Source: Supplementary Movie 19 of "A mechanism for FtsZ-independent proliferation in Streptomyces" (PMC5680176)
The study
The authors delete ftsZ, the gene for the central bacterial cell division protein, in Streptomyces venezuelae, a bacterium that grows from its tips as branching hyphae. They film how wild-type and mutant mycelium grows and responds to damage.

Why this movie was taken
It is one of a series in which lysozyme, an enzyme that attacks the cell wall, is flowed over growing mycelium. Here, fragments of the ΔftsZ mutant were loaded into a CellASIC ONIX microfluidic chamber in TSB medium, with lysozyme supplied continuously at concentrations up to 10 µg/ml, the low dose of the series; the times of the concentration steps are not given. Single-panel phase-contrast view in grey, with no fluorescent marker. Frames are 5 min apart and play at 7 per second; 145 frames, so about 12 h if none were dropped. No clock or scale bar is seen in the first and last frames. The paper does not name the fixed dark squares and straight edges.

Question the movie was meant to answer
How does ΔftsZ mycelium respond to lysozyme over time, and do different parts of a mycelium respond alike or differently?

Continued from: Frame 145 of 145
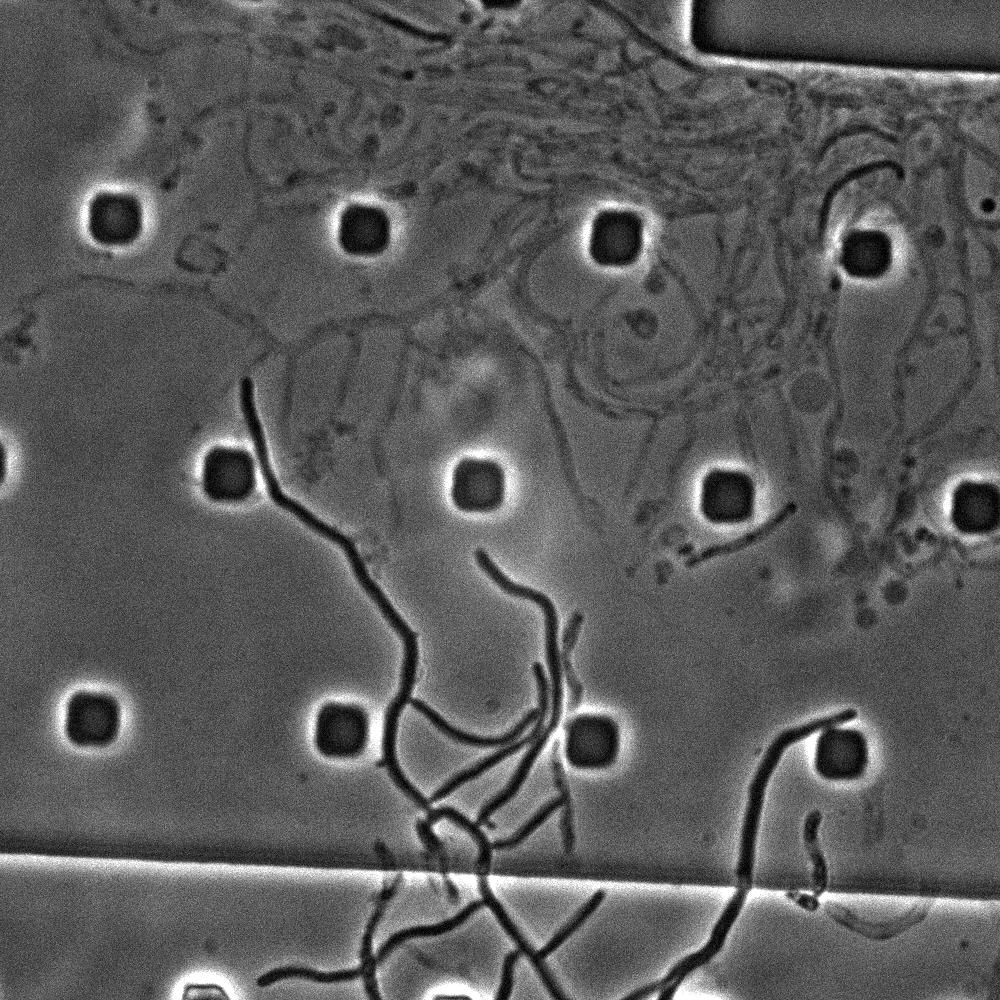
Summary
*Streptomyces* hyphae extend by inserting wall at their tips and branch by establishing new tips in older wall. Without FtsZ cross-walls, ΔftsZ hyphae can share cytoplasm over long distances. One short fragment emptied at 15–20 min, another developed a lasting pale gap, and several never grew. The fragment beneath the chamber block sent out its first tip at about 45 min and built a dense branching network, its leading tips advancing roughly one hyphal width per 5 min. In the clump at the lower edge, one hypha bulged and burst at 200–205 min; a dense strand beside it began regrowing at about 255 min and later branched. The large network's tips all stopped between 595 and 600 min and drew back slightly, probably as turgor fell. A few hyphae at its edge emptied at 630–635 min, contents spilled at branch ends from 655 min, and nearly all was empty by 670 min. Lysozyme probably weakened the wall until it burst, and the missing cross-walls let the loss spread. The clump's survivor kept growing to 720 min.

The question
The movie answers partly. ΔftsZ mycelium responded differently between and within individuals. Under the same medium, one fragment emptied early (frames 4–5), others stalled, and one grew for hours (frames 10–120) before arresting (frames 120–121) and lysing (frames 128–136). The separate survivor grew throughout that collapse (frames 120–145). Within the lysed network a few segments stayed dark to the end (frame 145), probably sealed off by membrane; one became a dense sphere, and none visibly regrew. In the companion wild-type movie, at up to 1000 µg/ml, whole branch ends paled with sharp borders while the rest of the hyphae stayed dense, which fits cross-walls confining damage. This movie does not show the membrane, the timing of lysozyme steps or an untreated control. It therefore cannot establish lysozyme as the cause, give a dose response, or show how segments sealed.

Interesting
1. The large network stopped growing and shortened about an hour before it emptied, while the survivor kept growing. A companion ΔftsZ mycelium at the same dose did much the same earlier, stopping near 470 min and emptying by about 520 min. An early leak that lowers turgor or membrane potential throughout the shared cytoplasm could explain this. I am confident of the order, not the cause. Test with a voltage dye, a fluorescent D-amino acid and DivIVA–GFP during timed lysozyme steps, with an untreated control.

2. The clump's survivor regrew from a dense strand about 50 min after the hypha beside it burst. Membrane resealing followed by a new polarisome could explain this, or the strand may always have been separate. Regrowth is clear; the earlier connection is hidden by overlap. Test by laser-cutting hyphae carrying a membrane dye and DivIVA–GFP, and by photobleaching cytoplasmic GFP to check whether compartments are isolated.

3. Contents first spilled beside branch ends. Newly made tip wall may be the weakest, or growth may have stopped there with the wall still thin. The position is clear for several tips, though the crowded base could hide other breaches. Test by marking new wall with a fluorescent D-amino acid pulse and filming rupture at shorter intervals.

